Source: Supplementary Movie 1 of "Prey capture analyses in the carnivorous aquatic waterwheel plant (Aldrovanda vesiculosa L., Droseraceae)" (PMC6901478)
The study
The authors put live water fleas (Daphnia longicephala, typically 3 to 6 days old) into a small water-filled cuvette with a single open trap cut from an Australian ecotype of the waterwheel plant, and film encounters between animal and trap at high speed. The trap has two convex lobes joined by a midrib, with infolded toothed rims; touch-sensitive trigger hairs sit inside it, and foliar bristles stand beside it. The animals have a compound eye, a pair of long second antennae used for swimming, and a tail spine.

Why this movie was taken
It is one of a series of recorded prey capture attempts, numbered 1 in the paper. Single greyscale view through a horizontally aligned stereomicroscope; no stain or fluorescent marker. The trap was fixed by its petiole in modelling clay; most traps in the series point downwards. Recorded at 1,000 fps and played at 20 fps (1 ms per frame if no frames were dropped). No printed clock. Scale bar 1 mm.

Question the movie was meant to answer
How do the water flea and the trap move during an encounter, and what becomes of the animal?

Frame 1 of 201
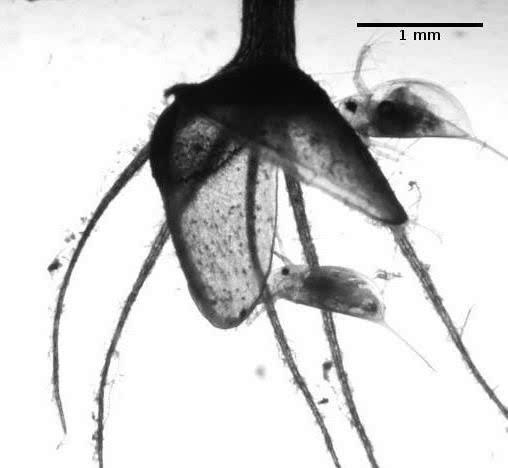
The waterwheel plant is holding a snap trap open and set, with one prey animal at its mouth. Two convex lobes hang from the midrib and petiole. Light passes through the thin outer part of the nearer lobe, whose small dark dots are probably glands, while the thicker tissue near the midrib blocks it. Long bristles extend past the lobes; the trigger hairs inside cannot be made out.

In earlier work on this species, a bent trigger hair sets off an action potential that spreads through the trap. Motor cells near the midrib then lose turgor, and this, together with released prestress, bends the midrib. That small bending is amplified into a fast swing of the lobes, in tens of milliseconds to about a tenth of a second. The film tests whether the water flea sets this off, and whether it can escape once the lobes move.

The lobes are still wide apart, so closure has not begun. The lower Daphnia has its head and antenna at the free rim of one lobe, among the bristles, with its body and tail spine trailing outside the lobe. The second animal lies against the outer face of the opposite lobe, where it is unlikely to reach the trigger hairs. Both have filled, dark guts.

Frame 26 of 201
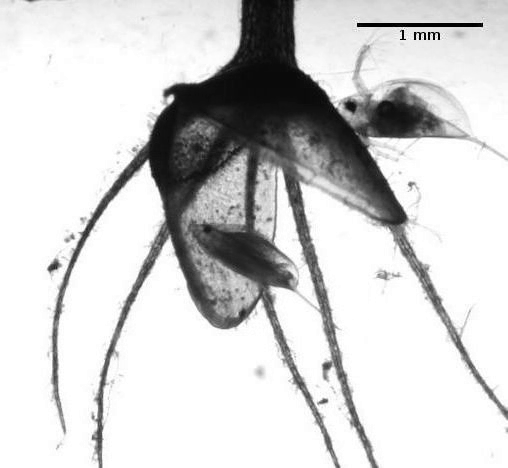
The water flea drives itself into the trap's gape with a single power stroke, while the plant has not yet responded. Its second antenna starts out reaching forward, sweeps back past the head and ends folded along the carapace by about frame 18. The body accelerates during the sweep, is fastest around frames 12 to 20 as the antenna folds, then slows as the stroke ends. At 1 ms per frame, it covers about 0.7 mm in 25 ms, peaking near 40 mm/s. Antennal muscles power this stroke; at this size, drag in the water quickly slows the glide.

The head now overlaps the nearer lobe, tilted toward the midrib, and the body looks narrower, so the animal has probably rolled. It darkens where light crosses both animal and lobe, which fits a position inside the trap, although one view cannot prove depth.

Lobes and midrib hold their position. Either no trigger hair has been bent enough, or one has and the motor cells have not yet visibly responded. The second animal stays still outside.

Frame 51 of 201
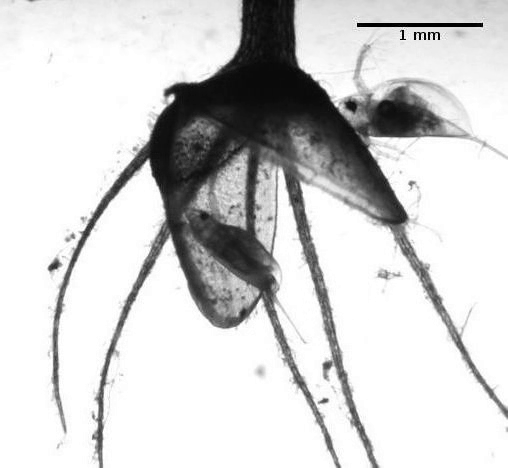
The water flea resets its swimming antenna while its glide into the trap runs out. The antenna lifts off the carapace, arches with its base leading and its branches trailing, then straightens toward the midrib by about frame 43. This is the recovery stroke; trailing branches, probably with their setae collapsed, would limit backward drag.

The body coasts forward only about 0.1 mm, stalls near the thick side of the nearer lobe by about frames 34 to 39, then the head slips back slightly. Drag from the water and the forward-swinging antenna could explain this, though a bump against the lobe is also possible. The body also tilts more steeply, by roughly 10 to 15 degrees, and the tail spine swings with it.

The extended antenna now points toward the inner part of the trap, where a further beat could bend a trigger hair. No contact is resolved, and the lobes and midrib still hold their open position, so any signal has not yet produced visible movement.

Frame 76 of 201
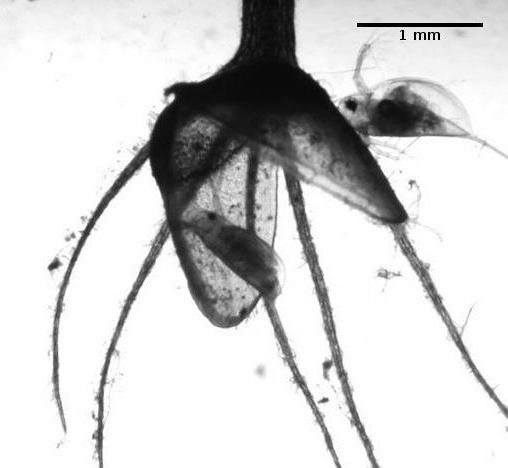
The water flea has stopped swimming forward and now turns slowly in the trap, with its visible second antenna held extended toward the midrib between strokes. Its head draws back from the thick side of the nearer lobe by only about 0.06 mm in 25 ms, roughly 2.5 mm/s, far below its stroke speed. The head profile opens in front of the eye and the carapace looks broader, so the animal is probably rolling back toward a side view. The tail spine swings with it until it merges with the line of a bristle.

Leftover rotation from the last stroke and recovery, or a small push from the hidden antenna, could cause this turn; contact with the lobe is also possible.

Lobes and midrib remain still although the animal has overlapped the trap for over 50 ms. That silence does not yet rule out a trigger-hair deflection during the entry. In the related Venus flytrap, closure starts 0.4-0.6 s after the stimulus (PMC7351144), and although the waterwheel trap is faster, some delay between touch and movement is to be expected.

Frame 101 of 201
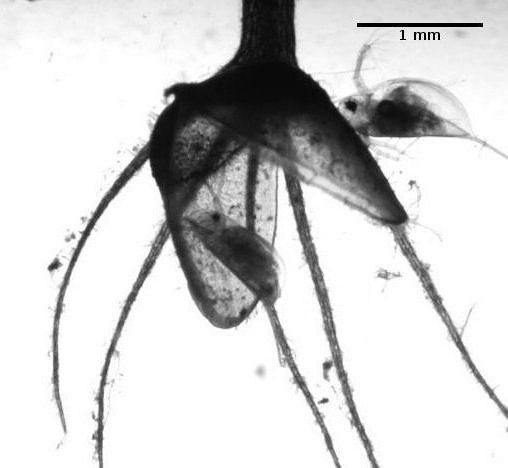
The water flea turns ever more slowly between strokes, and the trap has not moved. Its eye shifts only about 0.03 mm away from the thick side of the nearer lobe, a little over 1 mm/s and about half the previous rate. This shift runs against the direction of the entry stroke, while the rear of the body moves the other way, so the forward glide is already over and the animal is pivoting almost on the spot. Drag is probably damping rotation left over from the antenna's recovery, though a weak push from the hidden antenna is still possible.

The roll toward side view gains support: the head profile opens further in front of the eye and the carapace broadens. The tail spine swings opposite to the head and reappears beside the bristle by about frames 97 to 101. The visible antenna stays extended toward the midrib, probably ready for the next beat.

The lobes and midrib have not moved after more than 75 ms of overlap. Either the entry bent no trigger hair enough to fire the trap, or the signal has not yet become movement; no hair or contact is resolved. The second animal remains still outside.

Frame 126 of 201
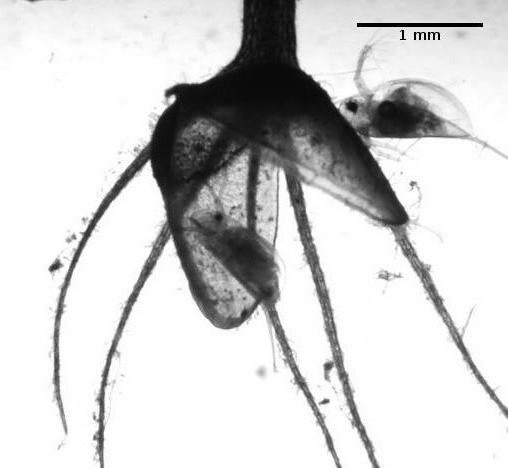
The water flea has almost stopped travelling but keeps turning in the open trap. Its eye moves only about 0.02 mm in 25 ms, just under 1 mm/s, and still away from the nearer lobe, so it is not gliding further in. The tail spine swings about 7 degrees, clear of the bristle and toward the nearer lobe's tip, while the beak-like rostrum stands out more sharply from the head. Both fit continued slow rolling and pivoting, with drag damping what is left of the turn.

From about frame 111, a thin process shows between the head and the thick side of the nearer lobe. It is probably part of the other second antenna, exposed by the roll or being extended. A small push by that antenna could sustain the turn, but contact with the lobe is unproven.

The gape stays unchanged after roughly 100 ms of overlap. The stillness alone cannot tell a missed trigger from one whose response is still on its way. How many stimuli an Aldrovanda trap needs had not been analysed in detail as of 2019 (PMC7671111).

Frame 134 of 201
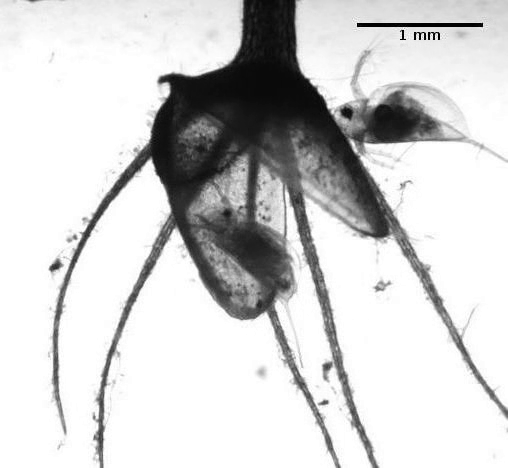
The trap has fired: both lobes are now swinging together with the water flea still between them. A slight inward creep around frames 127 to 131 speeds up sharply, and by frame 134 each lobe tip has moved nearly 0.2 mm, the opposite one at roughly 40 to 50 mm/s. Meanwhile the hooked projection beside the midrib lifts about 0.1 mm while the petiole stays still. That fits the midrib bending as motor cells lose turgor and prestress is released, with the bend swinging the lobes.

What fired the trap is not visible. Either the turning body or an antenna bent a hair recently, or the entry did so with a delay of about 100 ms.

The animal makes no visible power stroke. It shifts with the nearer lobe toward the opposite one, tail spine swinging the same way, so the lobe or the water it moves is probably carrying it. The outside animal also drifts after the retreating lobe, probably drawn by inflowing water.

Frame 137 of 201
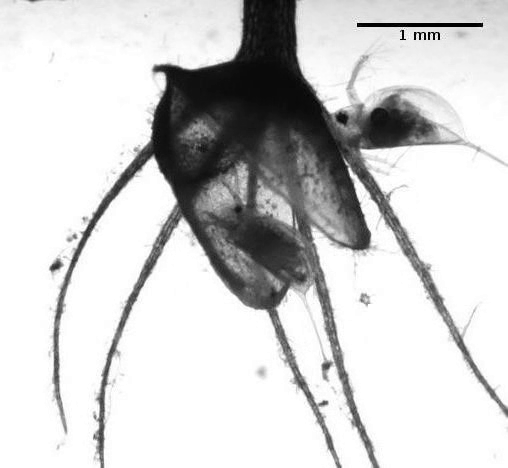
The trap is now in the fast phase of closure, swinging both lobes at about 60 mm/s at their tips, faster than the roughly 40 mm/s peak of the water flea's entry stroke. In 3 ms the gap between the tips shrinks from about 1.3 to 0.9 mm. The opposite lobe's steps are nearly even, so the sharp acceleration is probably over. The hooked projection rises another 0.1 mm while the petiole and bristles hold still, supporting midrib bending, with probably both turgor loss and released prestress driving it.

The Daphnia still makes no power stroke; its visible antenna stays extended toward the midrib. Its eye shifts about 0.1 mm, less than the rear body and tail spine, and always with the nearer lobe's swing. The lobe, or water pushed ahead of it, is therefore probably carrying it. Its rear remains in the gape, so it is not yet enclosed. The outside animal keeps following the retreating lobe, consistent with inflowing water.

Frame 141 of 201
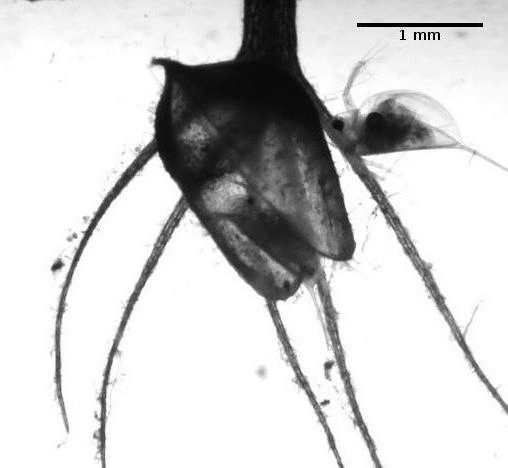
The trap is still closing but has begun to slow, and the water flea is now being hemmed in between the lobes. Over these 4 ms the lobe tips slow from about 50 to 20-25 mm/s, the tip gap falls from roughly 0.9 to 0.6 mm, and the hooked projection rises only about 0.05 mm. Much of the midrib's stored energy is probably spent, while resistance from squeezed water, and possibly the animal's body, grows as the gape narrows.

The Daphnia makes no resolved stroke. Its eye shifts about 0.12 mm, nearly matching the nearer lobe in distance and direction, which strengthens the view that it is being carried. By frames 140-141 the opposite rim overlaps the body and hides most of the extended antenna, although contact is unproven. Its rear and tail spine still protrude, so capture is incomplete.

A suspended particle beyond the opposite tip sweeps about 0.3 mm in the same direction as that lobe, directly supporting lobe-driven water flow, which probably also draws the outside animal along.

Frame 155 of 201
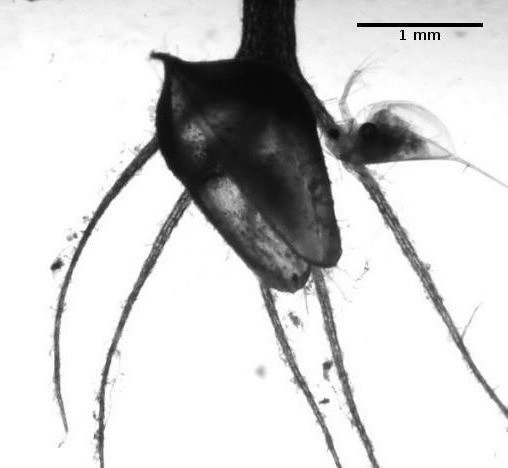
The trap shuts far enough to enclose the water flea, and as the snap brakes the animal shoots deeper inside. The tip gap falls from about 0.6 to 0.35 mm, the opposite lobe slows to under 10 mm/s after frame 143, and the nearer lobe almost stalls after frame 146. The hooked projection rises only about 0.03 mm. Midrib bending is therefore probably nearly spent, with trapped water, the prey and eventually rim contact resisting the rest.

The opposite rim hides the eye by about frame 143, and by frames 153-155 the rims overlap, leaving the body as a dark shape behind the lobe wall. From about frame 143 a thin process beside the head, probably the far second antenna, swings backward. The body then speeds up: between frames 147 and 155 its rear edge moves about 0.3 mm toward the midrib, and the protruding tail spine is pulled in at up to about 40 mm/s around frames 150-152. That is several times faster than the lobes and close to the entry stroke's peak speed. The animal has therefore probably made a power stroke, which carries it further into the trap. A squeeze by the converging rims could add to this, and the full sweep is hidden. One view cannot prove a sealed rim.

The outside animal drifts about 0.08 mm after the lobe, still consistent with passive entrainment.

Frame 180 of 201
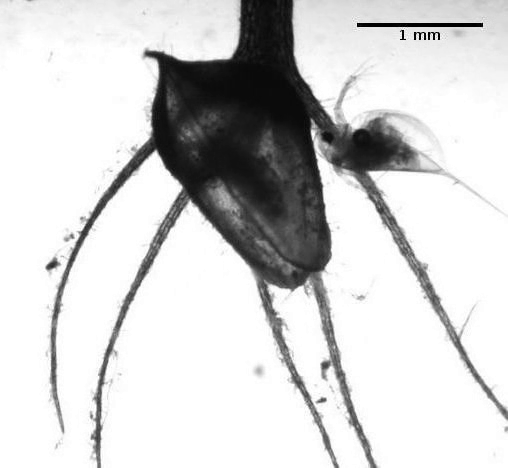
The trap has moved from snap to a slow final squeeze, with the prey still inside. Relative to the petiole, which itself sways by about 0.02 mm, the opposite lobe's tip advances about 0.1 mm in 25 ms, slowing to 2-3 mm/s against roughly 60 at peak. The tip gap narrows from about 0.35 to 0.25 mm, and the midrib's hook barely moves. This is probably the end of the same elastic and turgor-driven closure, slowed as water is squeezed out. In earlier work, a later narrowing follows the rapid closure (PMC7671111).

The Daphnia's inward run dies away early in this interval. Its tail spine draws in by almost another 0.1 mm by about frame 162, after which it can no longer be told apart from fine hairs at the tips. The dark shape behind the lobe wall then holds its place. No struggle or escape is resolved, although weak beats would be hidden.

Particles near the tips drift about 0.15-0.2 mm but slow, so the flow is dying away. The outside animal's head drifts about 0.05 mm toward the lobe and its body tilts roughly 5 degrees without an antennal stroke, consistent with passive transport.

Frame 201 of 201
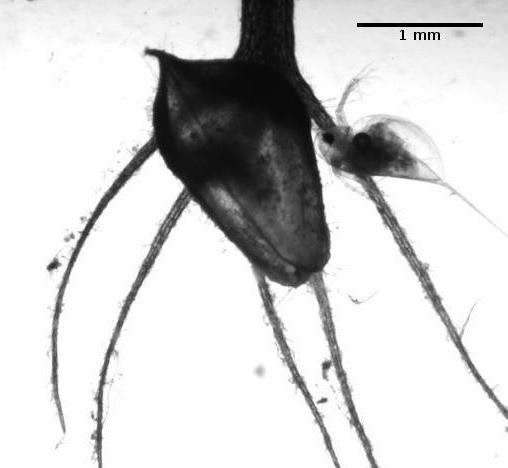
The trap's snap is essentially over, but the enclosed water flea moves again after about 30 ms of rest. Relative to the petiole, the opposite lobe's tip advances only about 0.02 mm in 21 ms, roughly 1 mm/s, and the midrib's hook rises by a similar amount, so midrib bending is nearly complete.

Behind that lobe's wall, the edge of the Daphnia's dark shape withdraws from the tips by about 0.15 mm, mostly after frame 193 and at up to roughly 20 mm/s, letting more light through the tissue there. Because the lobes hardly move, another antennal beat or a roll of the body is more likely than further squeezing, though the blurred silhouette cannot separate them. No part of the animal emerges.

The outside animal stops approaching but tilts about 5 degrees more without a stroke, probably from residual flow or sinking of its rear.

The film ends with one prey captured in roughly 20 ms of main closure, at the fast end of the 20-50 ms reported for this species (PMC7671111). Sealing, digestion and death lie beyond it.

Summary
The waterwheel plant's trap turns a touch into a snap. In earlier work, a bent trigger hair fires an action potential, motor cells near the midrib lose turgor, and released prestress helps bend the midrib, which swings the lobes. Here the water flea drove itself into the gape with one antennal power stroke (0-25 ms, peak about 40 mm/s). Its forward glide ended by about 37 ms as it reset the antenna, and it then pivoted and rolled ever more slowly (to 125 ms), with the lobes still open. At about 126-130 ms the lobes crept inward, then accelerated to about 60 mm/s at their tips. The projection beside the midrib lifted, about 0.3 mm by the end, while the petiole stayed nearly still, which supports midrib bending. The animal was first carried with the nearer lobe. As the rims passed over it and the lobes braked (about 147-155 ms), it shot about 0.3 mm deeper toward the midrib at up to about 40 mm/s, probably by another antennal stroke. Closure slowed to about 1 mm/s by 200 ms, probably as stored energy ran out and water resisted. The tip gap fell from about 1.3 mm at frame 134 to roughly 0.25 mm.

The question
The movie answers this partly. It shows the movements clearly: entry by one stroke (frames 1-26), a short glide and then turning in an open trap (26-126), main closure in roughly 20 ms (127-146), a run of the animal deeper into the trap (147-155), then slow narrowing (155-201). No stroke is visible while the lobes swing fast. The later inward run, and another shift of about 0.15 mm after frame 193, suggest the animal was alive and beating, but neither brought it out, so it was captured as far as the film runs. The trigger is not shown, because neither hairs nor contact can be resolved. One view cannot prove a sealed rim, and sealing, digestion and death come later.

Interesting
Closure began about 100 ms after entry, when the animal had almost stopped moving. A slow turn or an antenna may have bent a hair late, or the entry contact may have acted after a delay. In the paper's Movies 2 and 3 the trap also closes tens of milliseconds after the last visible entry stroke, so a delay is plausible. I am unsure which. A second camera focused on the hairs, with electrical recording from the trap, would separate these.

The water flea's probable stroke during enclosure took it the wrong way, deeper into the trap. Its head already pointed toward the midrib, so an ordinary forward stroke would help the plant to enclose it. I am fairly sure of the fast inward run, because the body edge and tail spine move several times faster than the lobes. I am less sure that the antennae drove it, because the rim hid most of the sweep and squeezing by the rims could add to it. Comparing live and dead animals placed head-first in traps would test this.

The second animal, outside the trap, moved about 0.3 mm after the retreating lobe without a stroke. Inflowing water probably drew it along, and a particle moving with that lobe supports this. I am fairly confident. Tracer particles and dead animals would show whether such flow also shifts prey at the gape.

